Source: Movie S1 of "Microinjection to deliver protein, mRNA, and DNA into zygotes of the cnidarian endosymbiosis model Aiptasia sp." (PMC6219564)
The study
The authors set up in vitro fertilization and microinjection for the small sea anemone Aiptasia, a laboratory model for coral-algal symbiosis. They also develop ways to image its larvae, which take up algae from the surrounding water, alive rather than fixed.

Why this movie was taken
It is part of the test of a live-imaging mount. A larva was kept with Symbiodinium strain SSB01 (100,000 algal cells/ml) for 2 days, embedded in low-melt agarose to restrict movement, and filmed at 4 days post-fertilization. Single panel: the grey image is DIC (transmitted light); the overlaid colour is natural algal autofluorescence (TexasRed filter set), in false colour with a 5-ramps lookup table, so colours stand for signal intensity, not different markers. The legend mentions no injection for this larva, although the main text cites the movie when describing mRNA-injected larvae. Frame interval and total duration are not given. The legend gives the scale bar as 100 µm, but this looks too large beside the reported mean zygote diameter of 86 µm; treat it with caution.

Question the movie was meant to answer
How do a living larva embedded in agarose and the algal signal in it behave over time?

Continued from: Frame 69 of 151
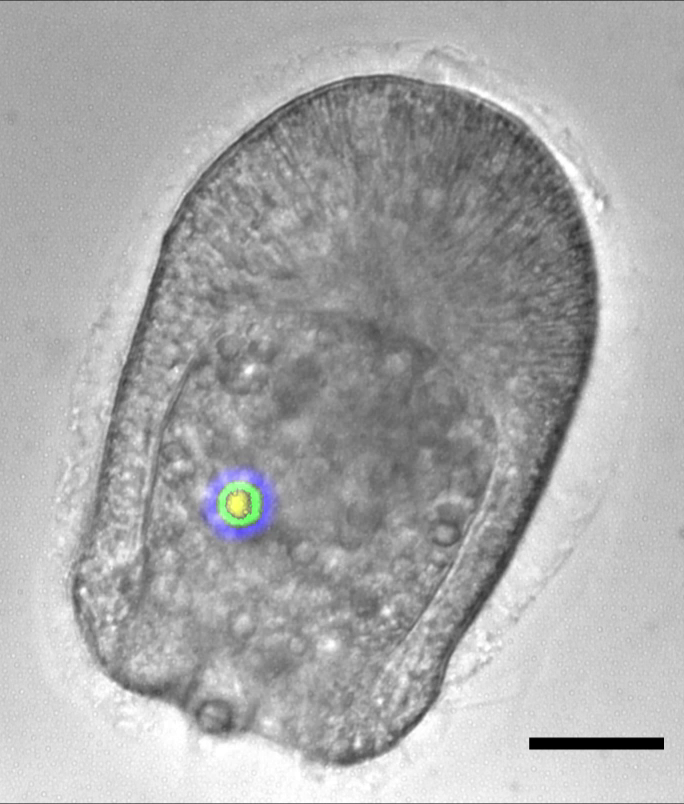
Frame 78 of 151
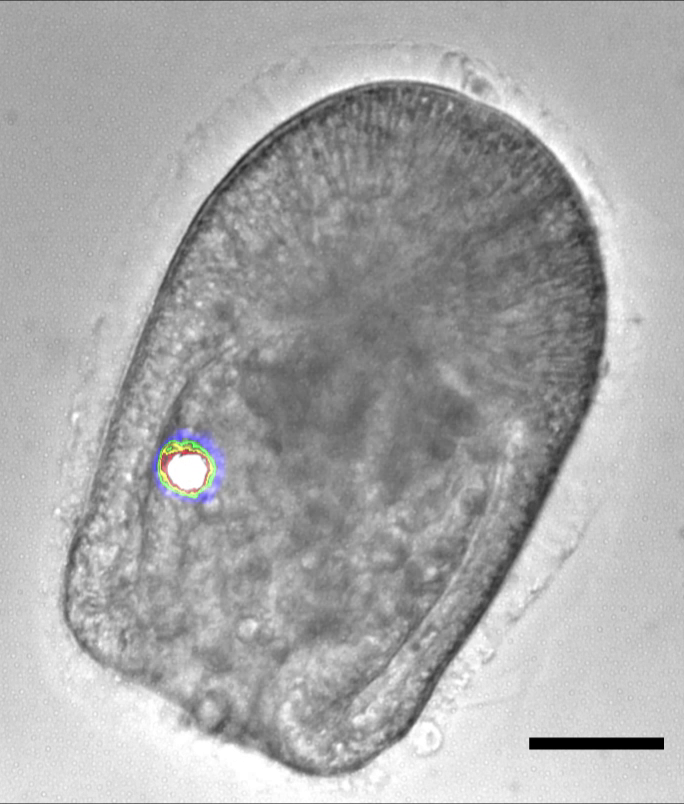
The larva has completed about its second turn and is just starting a third, having brought its alga back to the endoderm of the starting flank. The alga's steps shorten until it stops just inside the mesoglea-like line, then it edges back toward the midline. An endodermal vesicle just oral to it keeps close company for much of the approach, as expected if both sit in the same stretch of wall, though an alga stuck to the endodermal surface would do the same.

The chlorophyll signal climbs from mid-intensity back to saturation, but the saturated core peaks about a fifth smaller than at the previous return. Depth explains the swing within a turn; the decline from turn to turn looks more like photobleaching, though slow focus drift could add to it. A notch on the core's flank-facing edge persists as it brightens, then fills, as at this flank on the first return; chloroplast shape or shading by host tissue remains possible.

The rounded fold opposite reappears, as it did after the first turn, supporting inturned pharyngeal ectoderm at a fixed place. The oral indentation flattens while its round body blurs but hardly shifts sideways, so that body probably lies near the rotation axis, perhaps at the mouth.

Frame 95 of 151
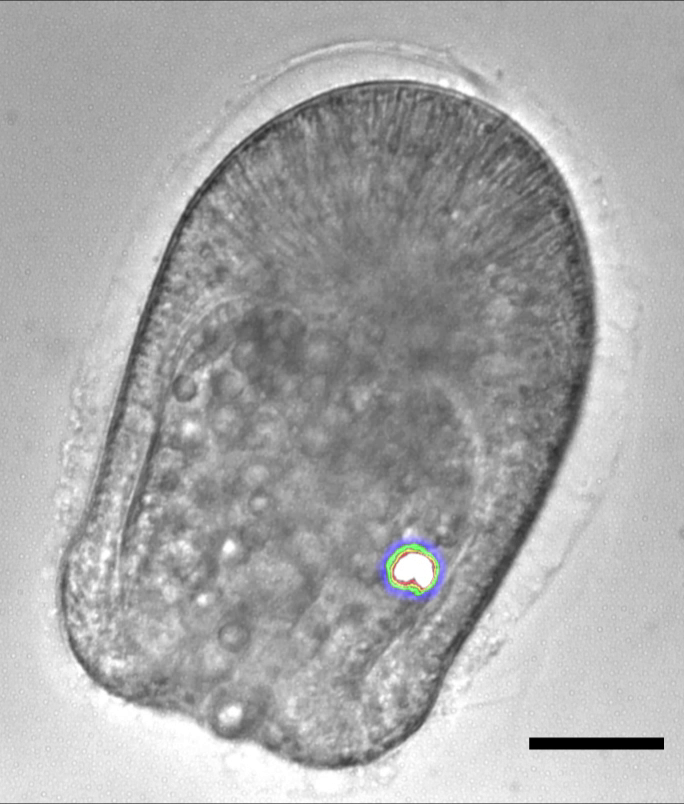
The larva is partway into its third turn and has carried its alga across the midline to the far flank again. The alga moves in near-even steps, slowing only slightly near the flank. This crossing comes 43 frames after the last, against 37 between the two before, so the larva is turning more slowly, after it became shorter and broader. A wider body dragging on the agarose, or weaker ciliary drive, could cause this.

The alga's saturated core vanishes briefly before the midline, then recovers, so depth again explains the swing. But each crossing on this face has dimmed further than the one before, and the recovered core is smaller than at earlier arrivals, which points to gradual chlorophyll bleaching. The oral-facing notch also returns at this flank for a third time, deeper than before. Whether it reflects chloroplast shape or host shading, its recurrence suggests the alga keeps its orientation to the surrounding tissue instead of tumbling freely. That favours firm lodging, though a symbiosome remains unshown.

A vesicle near the oral end drifts against the alga after mid-interval, and vesicles sharpen along the starting flank's endoderm. The round oral body sharpens but stays near the rotation axis. Fine filaments again arch over the aboral surface, possibly apical-tuft cilia, although the edge of an agarose pocket could look similar.

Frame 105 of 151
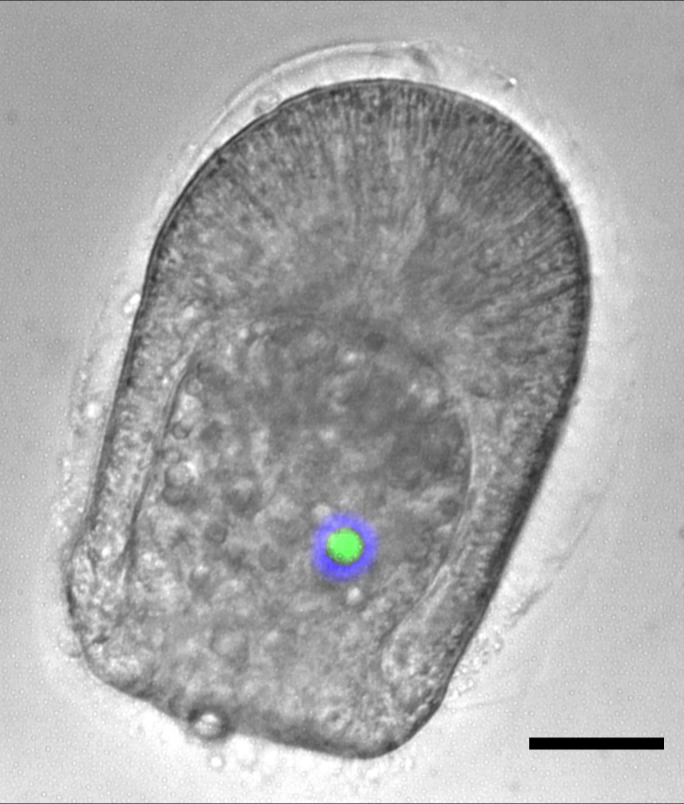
The larva rounds the far edge for a third time and starts carrying its alga back across the body's other face. The alga hovers beside the mesoglea-like line, then pulls away and settles into a near-even pace toward the midline. Its turning point comes about 44 frames after the previous one at this flank, against 38 before that, so the larva keeps turning but more slowly.

A bright endodermal vesicle passes just oral to the alga in the opposite direction, placing the two at different depths across the axis. The alga's core falls from saturation to a middle intensity band while its halo broadens. Defocus explains this dimming, which reversed on both earlier turns, but the signal is weaker at the same positions each time, so bleaching probably adds to it. The continuous arch over the aboral endoderm also returns at its usual phase.

The oral indentation flattens, leaving its round body projecting beyond the ectoderm. That body now looks more like material stuck to the outer surface than part of the mouth. Lodging of the alga is well supported; phagocytosis is not yet shown.

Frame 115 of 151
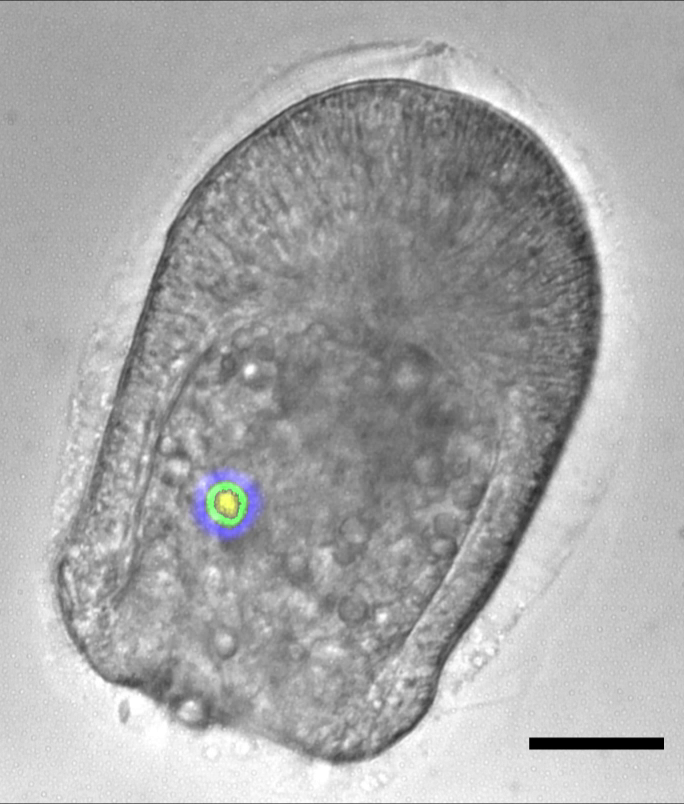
The larva continues its third turn, carrying its alga over the midline on the body's other face and back toward the starting flank. The alga moves in near-even steps, almost at right angles to the long axis. The accompanying pivot of the oral end is far too small to explain this path.

The alga's chlorophyll core shrinks, then climbs into the next intensity band before reaching the flank. This third recovery again points to depth for the swing itself. The low point is the faintest so far, with the inner signal covering about half the area it did here on the first turn, so cumulative bleaching is likely. The specks that opened its centre became the brighter core, confirming them as a band transition rather than gaps in the alga.

The vesicle cluster toward the aboral end of the starting flank returns with the alga, so the alga still roughly keeps its place among endodermal landmarks. The oral indentation also deepens again beside the attached round body, as it did late in the second turn, making an asymmetric rim turning into view likelier than a local contraction for this feature. Stable lodging is reinforced, but a symbiosome remains unshown.

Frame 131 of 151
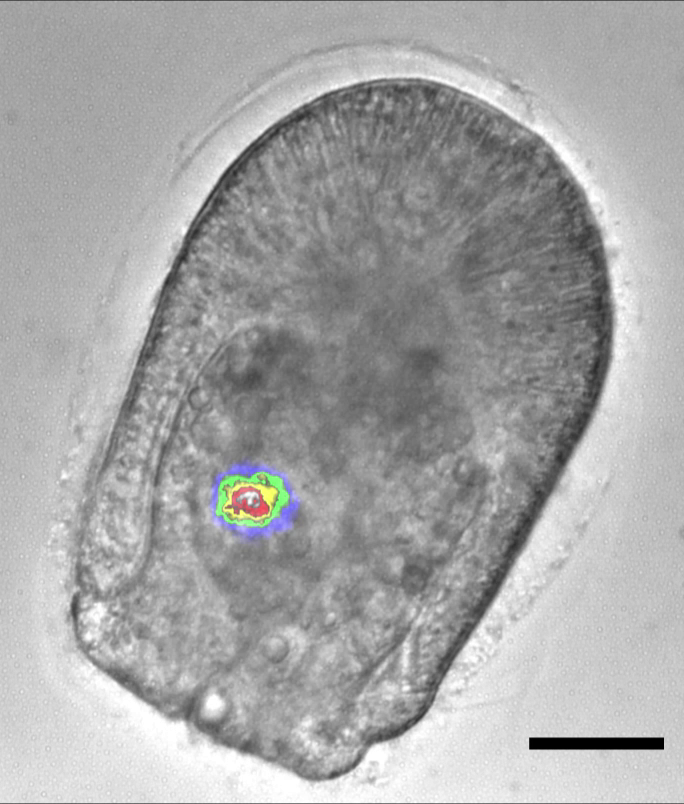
The larva completes its third turn and begins a fourth, returning its alga to the endoderm of the starting flank. The alga slows, reverses just inside the mesoglea-like line, then heads back in lengthening steps, far beyond what the oral end's pivot the same way explains. Its reversal comes about 47 frames after the last at this flank, against about 42 before, so the turning goes on slowing; ciliary drive could be weakening, or drag on the broadened body rising.

The chlorophyll core saturates broadly at the edge, but over about a third less area than at the first return, a further sign of gradual bleaching. Its notch again opens and fills, but moves from the flank-facing toward the oral-facing side, as a fixed alga turning with its host might show. The core then becomes ragged and dimmer toward the midline, probably from defocus and tissue scatter.

The attached round body now sits at an oral cleft with a faint line leading inward, perhaps the mouth and pharynx. A notch also opens in the rim below the far flank, like the one at the movie's start, so the mouth region may be puckering again. Stable lodging holds; phagocytosis remains unproven.

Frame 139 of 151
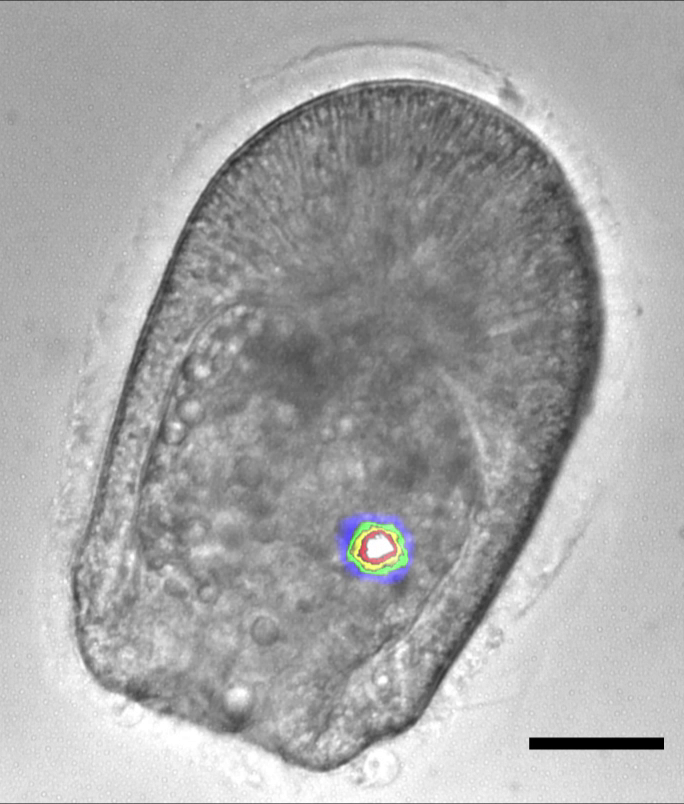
The larva is partway into its fourth turn, and its alga has crossed the midline and is closing on the far flank. The alga moves in near-even steps, almost at right angles to the long axis, while the body pivots little. Its midline crossing came 48 frames after the last on this face, against 43 and 37 before, so the larva turns more slowly each time, through weaker ciliary drive or greater agarose drag.

A dark endodermal vesicle drifts the opposite way, toward the starting flank, while the one near the oral end shifts only slightly. Vesicles then sharpen along the starting flank's endoderm, its rounded fold fades, and the mesoglea-like line clears on the far side, as at this phase of earlier turns.

The alga's ragged chlorophyll core fills back into a compact saturated spot. Its brightness on this crossing is close to that of the third turn, so the decline from turn to turn has nearly levelled off. The oral cleft becomes shallower, and its round body shifts slightly with the alga, straddling the rim, so whether it is external is less certain than I suggested.

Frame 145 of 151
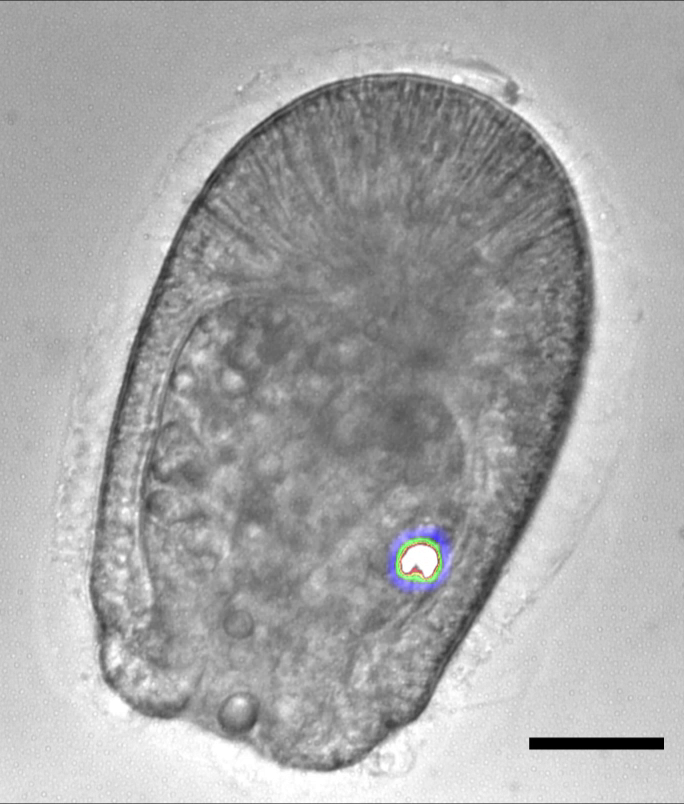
The larva has brought its alga back to the far flank for the fourth time. The alga's steps shorten until it barely advances, with its halo almost at the mesoglea-like line, as expected when an off-axis passenger rounds a turning body's edge. This turning point comes about 48 frames after the one near frame 97, against 38 and 44 before, strengthening the case for slower turning, though weaker ciliary drive and greater agarose drag remain indistinguishable.

The chlorophyll core saturates broadly again, about as large as on the third arrival, and its oral-facing notch reopens at this flank, so the alga still keeps its orientation to its host. That supports firm lodging, not necessarily a symbiosome. The larger oral vesicle drifts the opposite way, and the arch over the aboral endoderm becomes continuous.

At the oral end, the starting flank draws inward and rounds into a lobe beside a deepening cleft, while the opposite rim hardly moves. The larva also becomes slightly longer and its oral half narrower, partly undoing its earlier shortening. No such lobe formed at this phase of the second or third turn, so active reshaping of the mouth region is likelier than rotation alone. The round body sharpens in the cleft and stays almost still, so it probably lies near the axis.

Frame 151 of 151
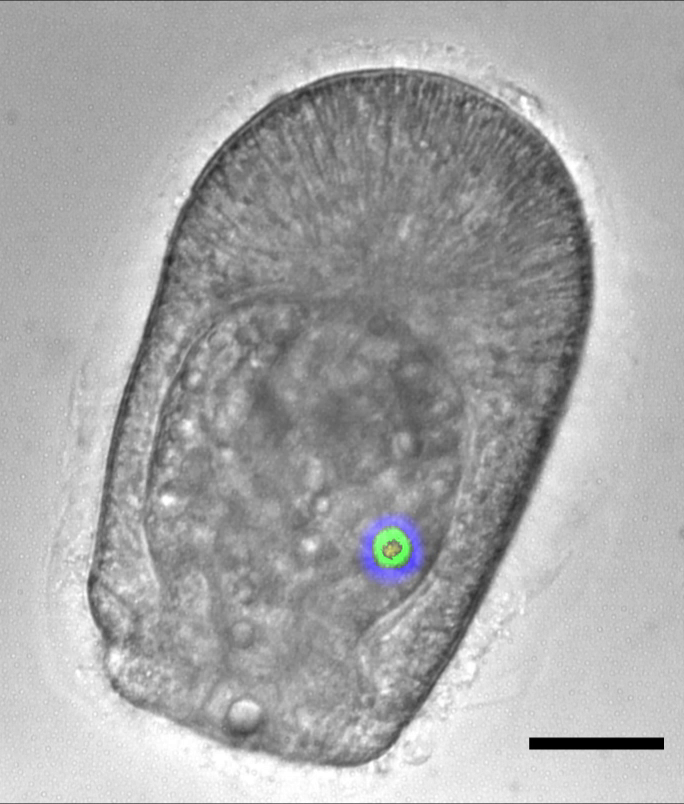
The larva has rounded the far edge for a fourth time and begins carrying its alga back across the body's other face, about three and a half turns into the movie. The alga hovers for a frame or two, then moves inward while the body barely pivots. Its chlorophyll core falls through successive intensity bands as the halo broadens and the notch disappears, as at this phase before; each earlier dimming reversed, so defocus again fits best.

At the oral end the cleft flattens and the lobe merges back into the rim within a few frames, while the larva goes on narrowing slightly. A brief local contraction that relaxes fits this, though rotation of an asymmetric rim may contribute. A rounded fold sharpens on the far flank, probably ectoderm turning in toward the pharynx. The round body stays put but its centre brightens, consistent with a depth change near the axis.

The agarose-held larva keeps turning, more slowly than at first, with its alga stably lodged; phagocytosis remains unproven.

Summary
This Aiptasia planula keeps turning about its long axis inside the agarose, probably driven by its ectodermal cilia, and carries one compact focus of algal autofluorescence with it. The alga starts in or against the endoderm of one flank (frame 1) and reaches the opposite flank by about frame 15. It returns across the body's other face to the starting flank around frame 34. It turns back at the far flank again near frames 53, 97 and 145, and at the starting flank near frames 76 and 123, so the larva makes about three and a half turns. The turns lengthen from about 37 to 43 to 48 frames.

The alga stays inside the mesoglea-like line throughout. Its chlorophyll signal saturates near the flanks, dims most on the other face (frames 24, 64 and 107), then recovers, so changing depth explains the swing within each turn. At matched positions, however, the signal shrinks over the first three turns and then levels off, which suggests photobleaching, possibly with some focus drift.

Between about frames 31 and 60 the larva shortens by about 6% and its oral half broadens by over 10%; this partly reverses from about frame 140. Its long axis swings within about ten degrees, and its layers stay intact.

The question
The movie answers this partly. It clearly shows that agarose keeps the larva in view without stopping it: the body stays in place while the alga shuttles between flanks (frames 1, 15, 34, 53, 76, 97, 123, 145). The algal signal persists as one focus without visible expulsion. It regains saturation at each flank, but the saturated area at the starting flank falls by about a third between frames 35 and 125. Opposed vesicle motion (frames 41, 105) and returning landmarks (frames 69, 115) favour co-rotation with the endoderm over free drift.

It does not show uptake or a symbiosome, or whether the focus is one cell or several. In other Aiptasia larvae given SSB01, 63% of the algae inside appeared to be in the endoderm [PMC5007887], so that position is plausible but not certain here. Without a frame interval, turning speed and the length of survival remain unknown.

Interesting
1. The alga keeps its place among endodermal landmarks, and its oral-facing notch recurs at the far flank (frames 15, 53, 97, 145). It may be firmly held, perhaps within a host cell, with the notch a gap in its chloroplast. The paper's companion confocal movie of another larva shows algae with lobed or hollow autofluorescence, some ringed by host membrane marker just inside the mesoglea. I am fairly confident of lodging, but not of phagocytosis. The same membrane marker in this larva would settle it.

2. The larva turns in one direction throughout, since the deep dimming falls on the same crossing each time, but it slows by about 30% after it becomes shorter and broader. A wider body may drag more on the agarose, or contraction and ciliary slowing may go together, as in Acropora larvae when light dims suddenly [PMC13245902]. I am sure of the slowing, but not of its cause. High-speed imaging of cilia in embedded larvae under steady and changing light would test this.

3. The mouth region changes shape. Clefts set off a lobe at the oral end in frames 1–16 and reappear around frames 129–147, but not at the same phases of the second and third turns. Local contraction probably shapes them, although a shallower dip beside a round body recurs with rotation (frames 69, 115). That body sits at the oral end from frame 1 without visible algal autofluorescence, and could be food, debris, a shed host cell or a bleached alga. My confidence in its identity is low. Depth stacks with DNA and membrane dyes could identify it.

